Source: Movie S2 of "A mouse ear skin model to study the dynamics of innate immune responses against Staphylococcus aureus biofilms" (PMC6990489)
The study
The authors inject a calibrated dose of Staphylococcus aureus, in either planktonic (free-living) or biofilm form, or culture medium alone as a control, into the ear skin of living, anaesthetised mice. They use confocal imaging to follow the innate immune cells at the injection site over time.

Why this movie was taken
It is the early time-point recording for the planktonic form. A LysM-EGFP transgenic mouse received about 10^7 CFU of planktonic S. aureus in 3.8 µl, injected into the dorsal ear dermis. Green is EGFP in innate immune cells (mainly neutrophils and monocytes/macrophages); magenta is mCherry-expressing bacteria. Hairs are autofluorescent and also appear magenta; the ear was not shaved. Single panel; each frame is an average-intensity projection of a z-stack, with stacks 41.73 s apart. The printed clock gives hours:minutes after injection, from 03:20 to 03:49. Scale bar 100 µm.

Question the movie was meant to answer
How are the green cells distributed relative to the bacteria, and how do their positions, numbers and movements change, if at all, during the recording?

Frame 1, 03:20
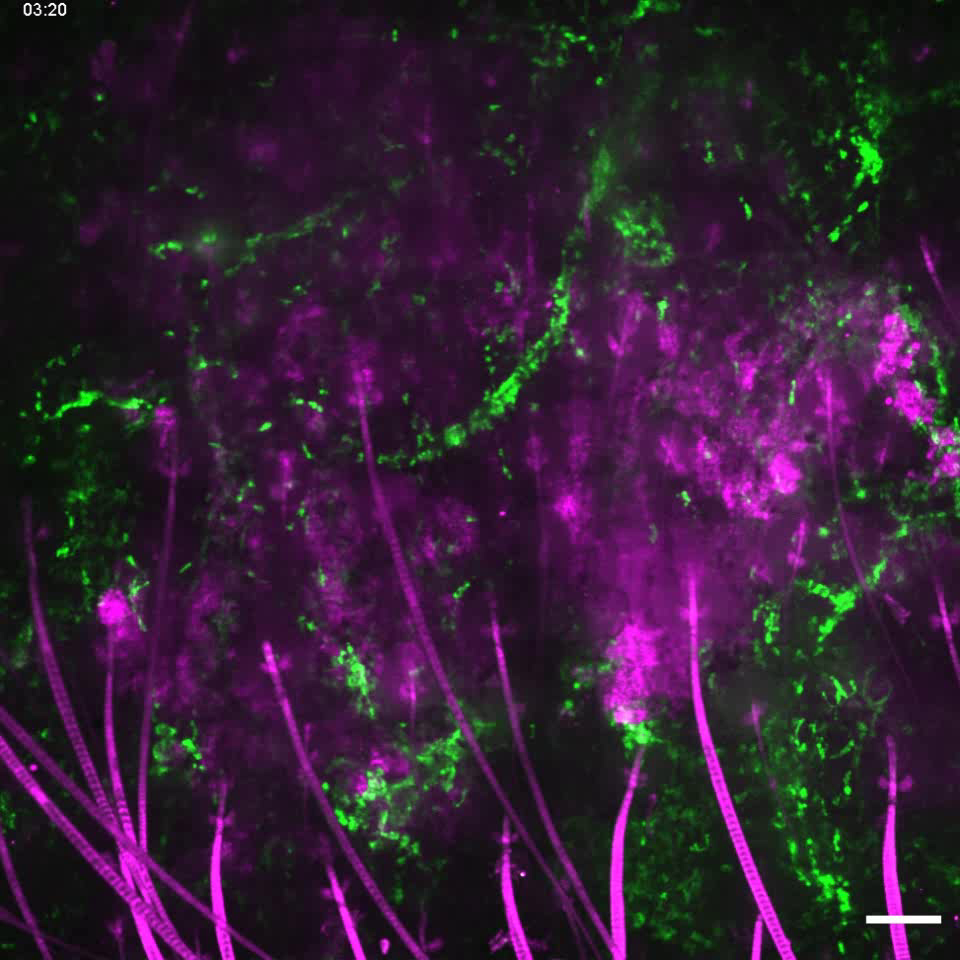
This is living mouse ear dermis a little over three hours after planktonic *S. aureus* was injected, when resident sentinels should already have sensed the bacteria. In infected skin generally, macrophages, mast cells and keratinocytes release chemokines and activate venules; neutrophils then roll, adhere, cross the wall and crawl toward the bacteria to engulf them, with monocytes following. LysM-EGFP marks these myeloid cells and mCherry the bacteria, so the recording tests whether phagocytes reach free-living bacteria and keep moving among them.

Phagocytes are already plentiful, probably through recruitment. EGFP cells are packed along a long curved track and shorter branching ones, probably vessels with leukocytes inside or just outside the wall, while many others lie scattered or clustered in the tissue between. The injection alone draws some cells: an ear given only medium also holds scattered EGFP cells, but without such packed tracks and clumps. The bacteria form several dense, uneven patches within a fainter mCherry haze; the striped shafts are autofluorescent hairs, and some spots at their bases may be follicle signal too. Phagocytes cluster against the lower edge of one dense patch, where the two signals overlap, and intermingle with bacteria in the granular region near the ear's other large deposit, but the patch cores hold few bright cells. Because depth is averaged, overlap suggests contact without proving uptake, and one frame cannot show migration.

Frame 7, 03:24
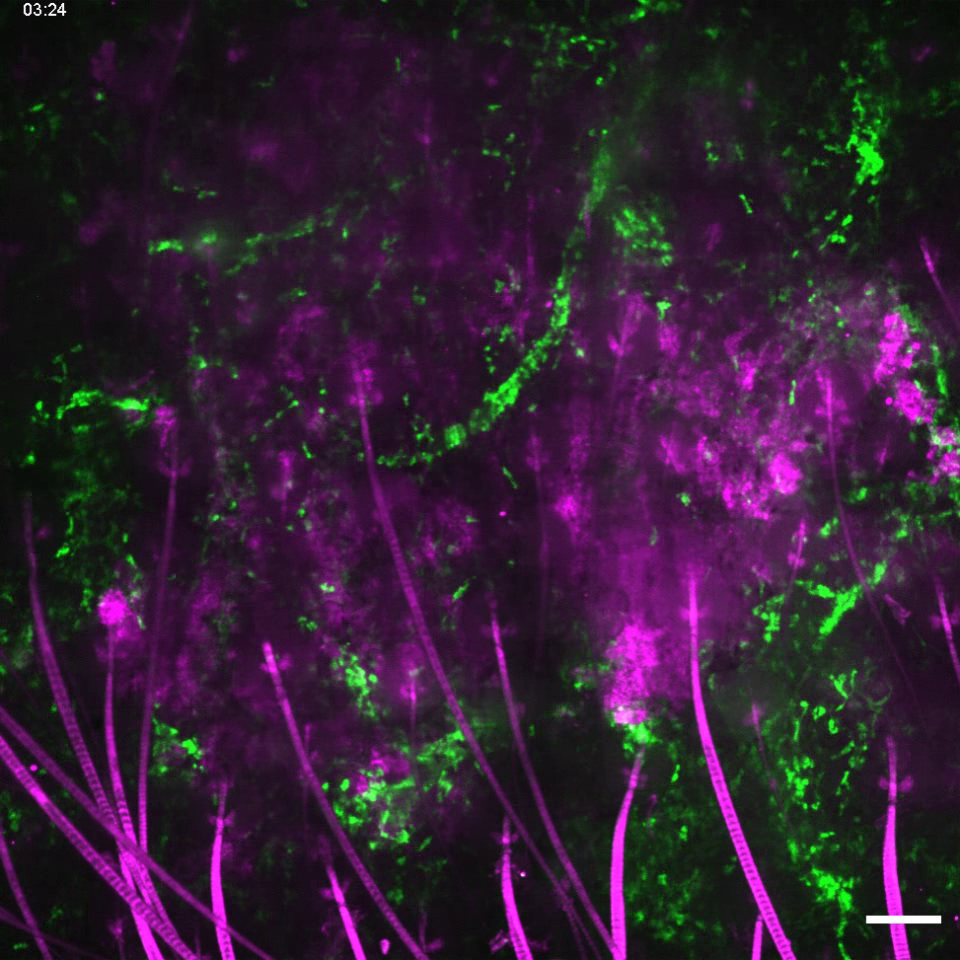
The phagocytes are crawling actively within the dermis, but over four minutes this movement does not add up to a visible advance into the bacteria. To the side of the dense patch whose lower edge holds a phagocyte cluster, scattered EGFP cells change outline and neighbours from one stack to the next, some stretching and others rounding up. Such shape change suggests the actin-driven crawling typical of neutrophils, which in other inflamed tissues cover several micrometres per minute; crowding makes individual paths here uncertain.

Other cells are more settled. The cluster at the patch's lower edge stays in place, perhaps because its cells are held by contact with bacteria or are engulfing them. The long curved track also keeps its course and dense filling, so most of its cells are not being swept along by blood flow, fitting adherent or perivascular leukocytes. The mCherry deposits keep their shape, with no visible clearance or dispersal.

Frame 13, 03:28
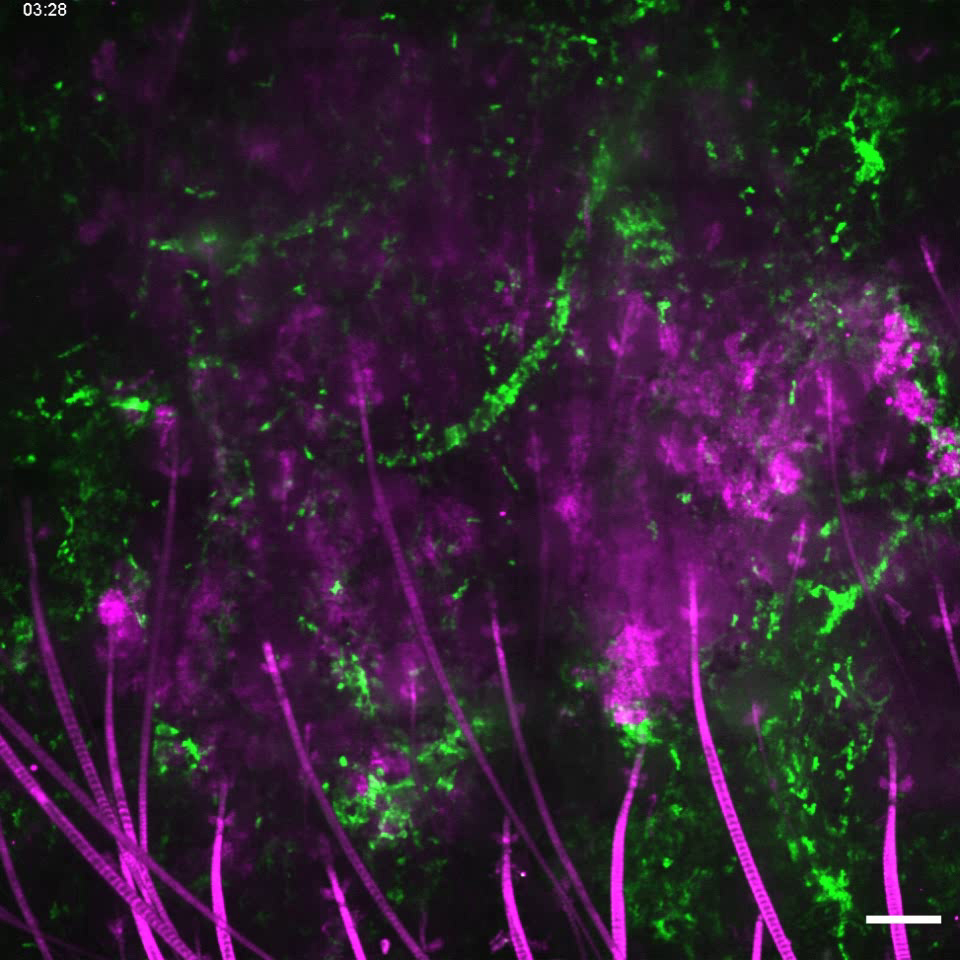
The phagocytes are now partly dispersing from a local group, and individual cells advance toward bacteria. Beside the bright branched EGFP clump, a compact group at the margin of the mCherry haze loosens over successive stacks into separate cells. Its leading cell moves about 30 µm into the haze in under three minutes, close to 10 µm per minute, which fits neutrophil crawling: LysM-EGFP neutrophils in bacterially infected mouse footpad move at a median of about 8 µm per minute (PMC2645696). A second, elongated cell creeps about 20 µm toward the phagocyte cluster under the dense patch. Chemoattractants from bacteria or from other phagocytes may guide them, but so few cells cannot establish chemotaxis, and movement in depth could contribute.

The neighbouring branched clump holds its position, so motile cells and a stable aggregate coexist within about 100 µm. Farther from the haze, scattered cells stretch and travel in varied directions, with at most a weak lean toward the bacteria. The cluster at the dense patch's lower edge and the long vessel-like track also hold their places. The patch cores remain sparsely occupied and their mCherry signal keeps its shape, so these advances have not yet produced visible invasion or clearance.

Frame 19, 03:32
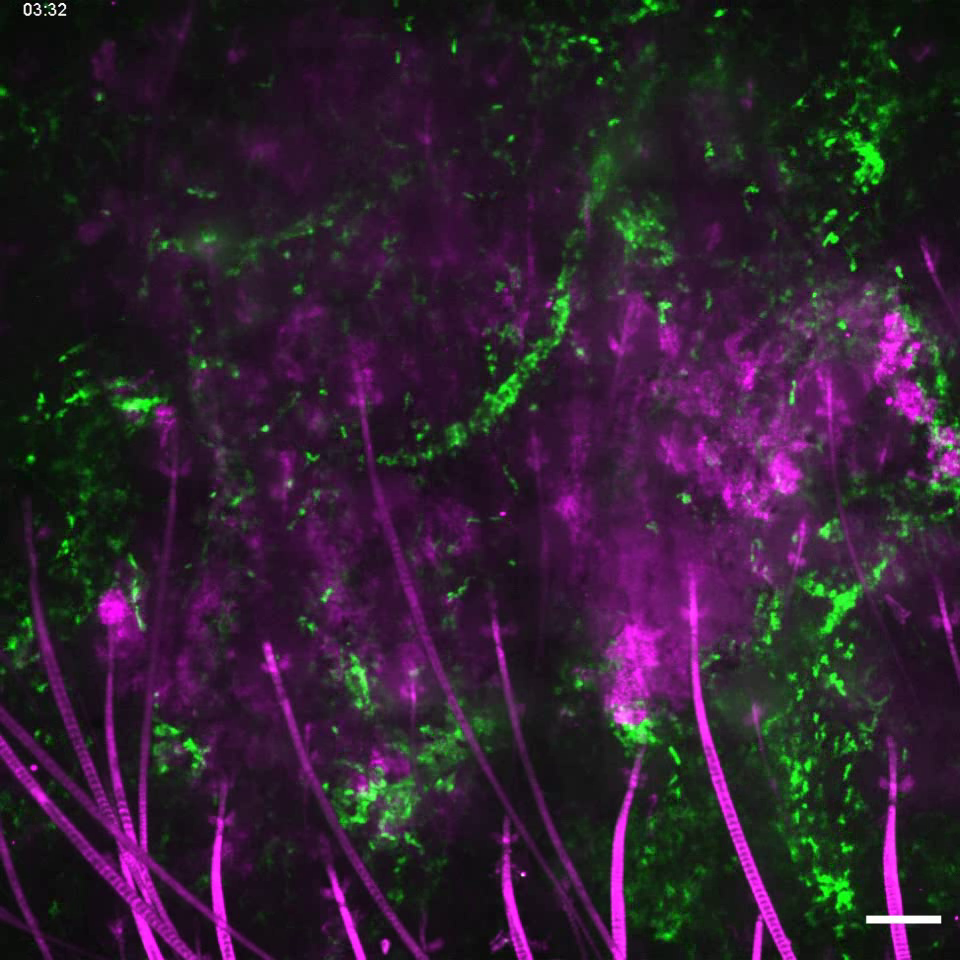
The phagocytes keep crawling, mostly along the bacterial margin, so the advance at 03:28 does not develop into a coordinated front. The loosened group beside the branched clump re-forms an elongated chain at the edge of the mCherry haze. The cell that had led into the haze does not go deeper: it turns along the margin, travels roughly 55 µm in four minutes in the direction of the dense patch, and joins dimmer cells beside a hair at the corner of the haze. A few other phagocytes gather within the haze around a small mCherry spot, where the signals overlap, probably inspecting or engulfing bacteria there. Another cell crawls along the upper edge of the largest deposit at about 10 µm per minute and away from it, so contact with bacteria does not always arrest a cell.

Below the branched clump, a stretched aggregate separates into rounder cells, and nearby cells rearrange into a tighter column. Contacts between these cells are therefore brief. Competing attractant signals from bacteria and neighbouring leukocytes could explain the mixed directions, though this movie cannot separate attraction from obstruction by tissue.

The branched clump itself, the cluster under the dense patch and the vessel-like track persist, and the bacterial deposits keep their shape. EGFP-bright area around and below the clump is about a fifth larger than at 03:20, from redistribution, movement out of depth or new recruitment.

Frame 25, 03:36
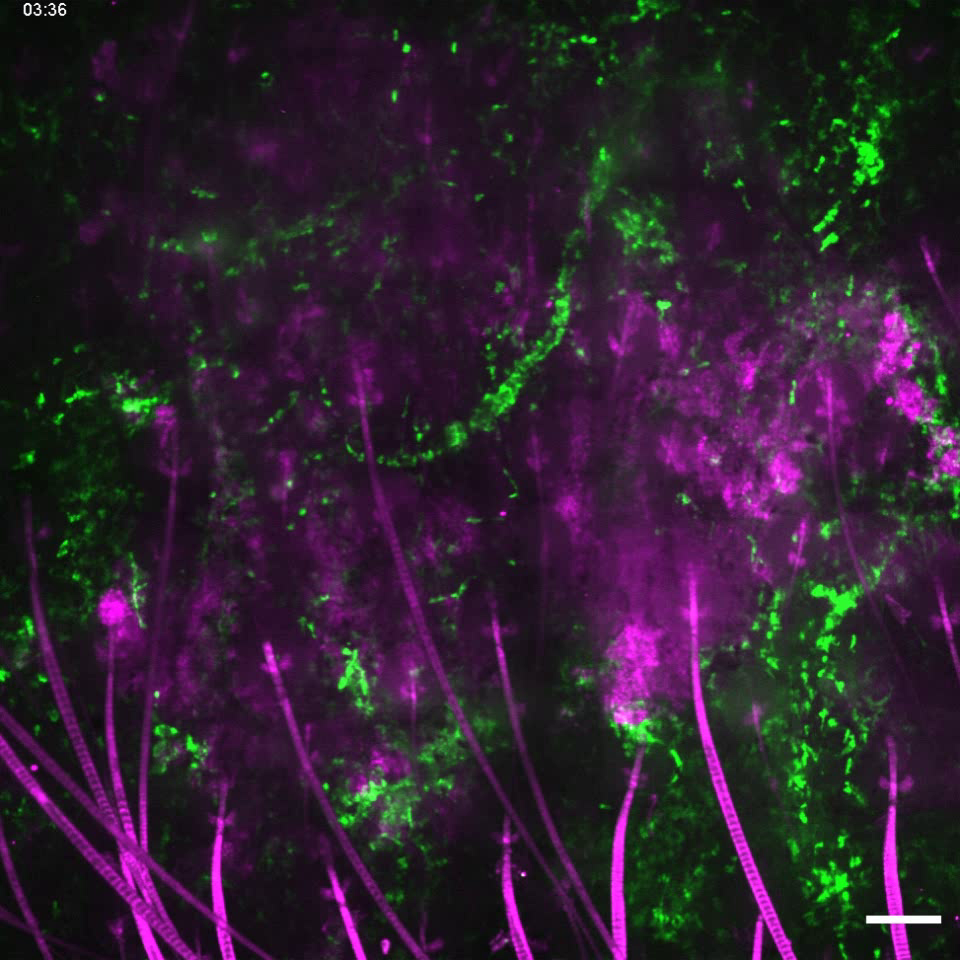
The phagocytes below the branched clump are reorganising into loose files rather than advancing on the bacteria. Scattered cells and small aggregates string out into roughly parallel chains of separate, partly elongated cells, running alongside the mCherry haze and away from it rather than into it. Such alignment probably reflects crawling along shared paths such as small vessels or collagen bundles, or cells following one another, though neither vessels nor matrix is labelled here. The clump keeps its position while its lower arm breaks into a chain, so the site is more stable than its individual cells.

At the lower end of the long vessel-like track, a single elongated cell arrives from the tissue beyond, crawling about 25 µm until it meets the outermost cell of the track. The track therefore gains a cell from outside here rather than sending cells out, while its densely filled part stays put. This fits a neutrophil crawling along or toward a narrow vessel, although only one cell does so.

Within the haze, the few cells around the small mCherry spot extend as a short chain toward the largest deposit. The cluster under the dense patch stays in place. The bacterial deposits keep their shape and sparsely occupied cores. Their mCherry dims slightly, but autofluorescent hairs dim as much, so bleaching explains it better than clearance.

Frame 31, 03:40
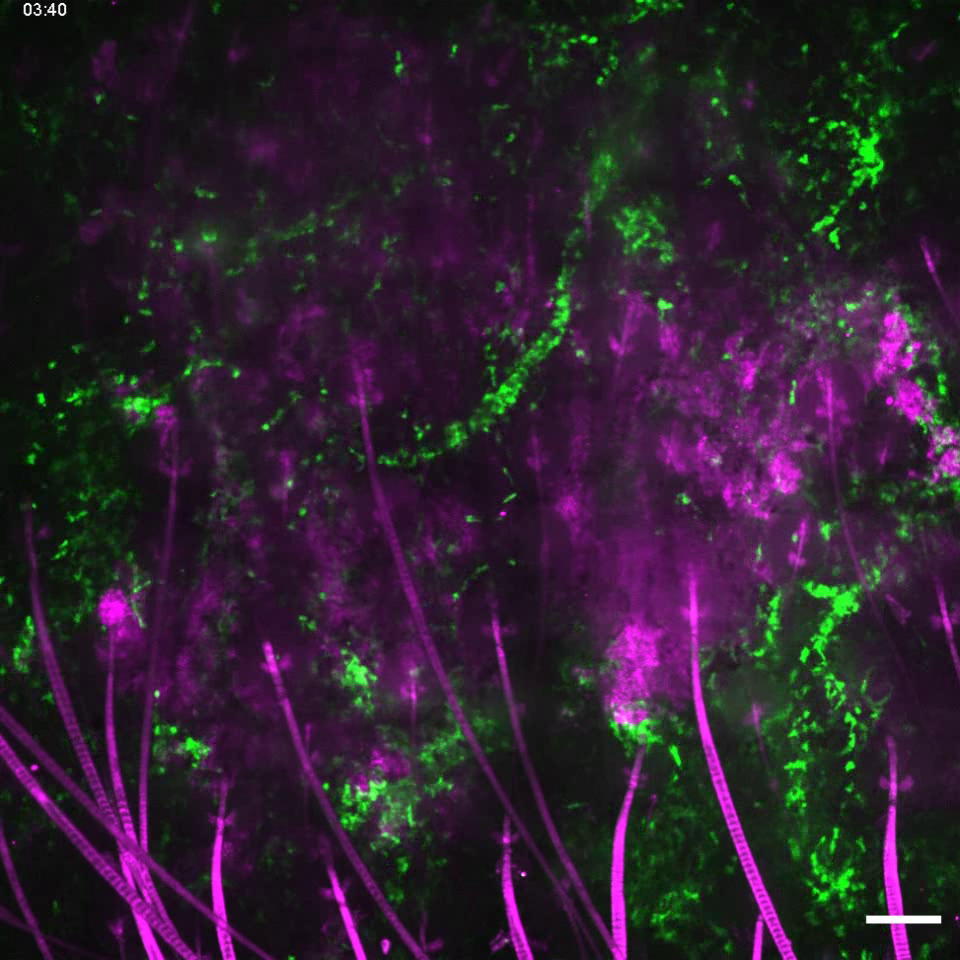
The phagocytes are regrouping, so the loose files of 03:36 prove as short-lived as the earlier aggregates. Below the branched clump, separate cells draw together into a thicker, nearly continuous curved strand joined to it, while the file further down becomes patchier. Beside the haze, another chain tightens into a short column without entering it, and the few cells around the small mCherry spot within the haze draw into one elongated body and leave the spot. The same linking occurs in the distant group beyond the largest deposit, where two elongated aggregates merge into a chain reaching toward their cluster. At a hair base on the far side of the ear, phagocytes have been leaving an extended strand while a compact cluster at its end grows.

In damaged tissue, neutrophils gather through relayed signals such as LTB4 (PMC7372224), and that may happen here, but shared tissue paths would give similar chains. At the hair base, loss from the strand and gain in the cluster fit local redistribution. Around and below the branched clump, EGFP-bright area is about a third larger than at 03:20, so exchange within that site is not the whole explanation; new arrivals or cells rising from depth must contribute.

The cell that reached the end of the vessel-like track stays there, thinning into a fine process. The cluster under the dense patch holds, and the bacterial deposits keep their shape, still without visible clearance.

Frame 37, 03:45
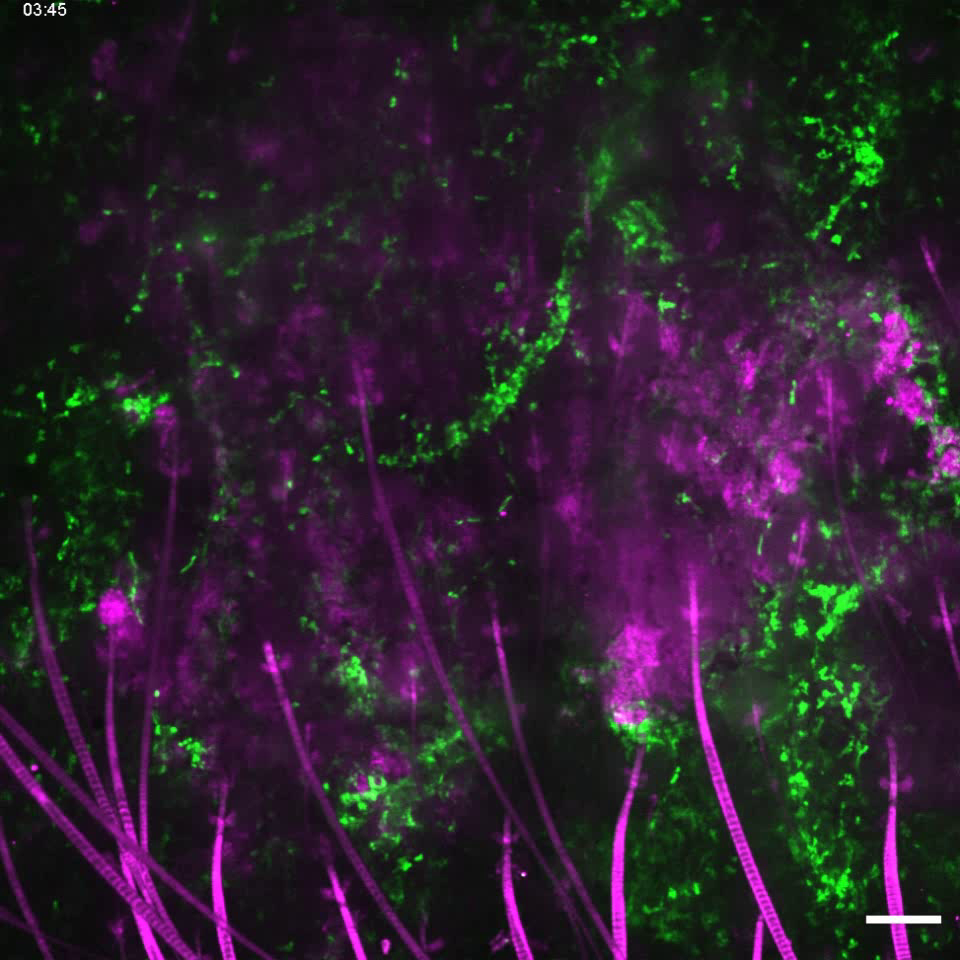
The phagocytes disassemble the strand they had built by 03:40, so some of these multicellular links last only minutes. Below the branched clump, the curved strand first thins and gaps, then its cells separate. By 03:45 many lie as distinct, irregular cells in a looser group between the two former files, while the outer file has lost cells. The inner file instead becomes more continuous down toward the lowest cluster, which loosens. Cells thus exchange between neighbouring sites, but total EGFP-bright area there still edges up, so exchange is not balanced by equal loss within the visible site.

The column beside the mCherry haze also loosens, and while most of its cells stay at the margin, one stretches a short way into the haze. An elongated phagocyte creeps through the haze toward the largest deposit, and another now sits just beneath the deposit's lower edge. In the distant group beyond that deposit, the chain does not break up: it stays linked, reaches almost to its cluster, and only its outermost cell rounds up. A small cell splits off there and moves about 20 µm in three minutes. Contacts are therefore reversible in some places and more lasting in others, perhaps where a local signal or tissue path persists.

The cluster under the dense patch and the filled vessel-like track persist. The bacterial deposits keep their shape, with no visible clearance.

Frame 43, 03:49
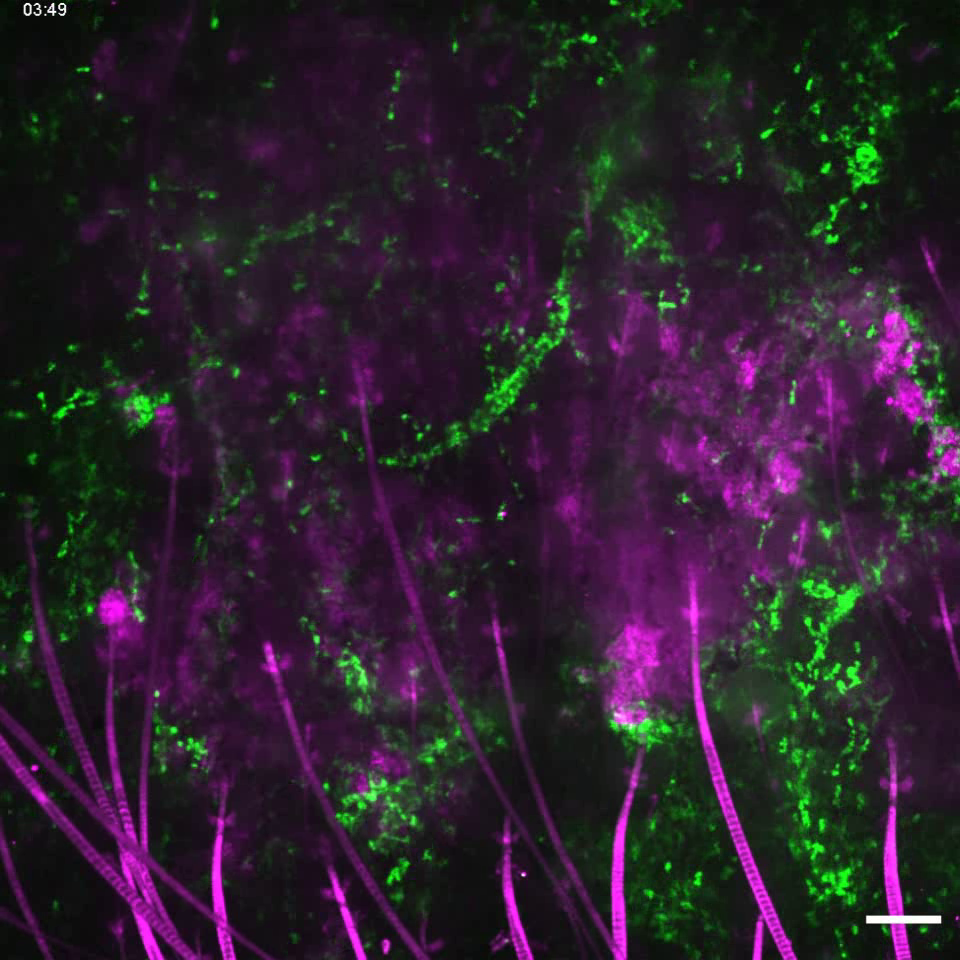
The phagocytes below the branched clump link up again, so the breakup seen at 03:45 was one phase of repeated gathering and scattering. The loose group first stays separated from the clump by a gap. In the last minute or two, cells fill that gap and form an irregular strand, while the clump itself becomes less compact. This fits cells crawling between the two sites, though movement in depth could contribute. The inner file persists and the outer one stays patchy.

Other aggregates are steadier. The distant group beyond the largest deposit keeps its compact knot and linked chain, while several separate elongated cells crawl through the tissue beyond it, the clearest one toward the deposit at about 10 µm per minute. At the hair base, the phagocyte cluster becomes denser and is now well over a third larger than at 03:20. Stable, growing and dissolving groups side by side suggest that local cues matter, although a tissue-wide signal acting on top of them is not excluded.

The cluster under the dense patch, the filled vessel-like track and the bacterial deposits persist. Over 29 minutes, phagocytes move vigorously around the bacteria and contact some edges without visible mass invasion or clearance. EGFP-bright area rises by about 40% around and below the branched clump and by roughly a tenth over the field, which fits continuing arrival but could include cells rising from depth.

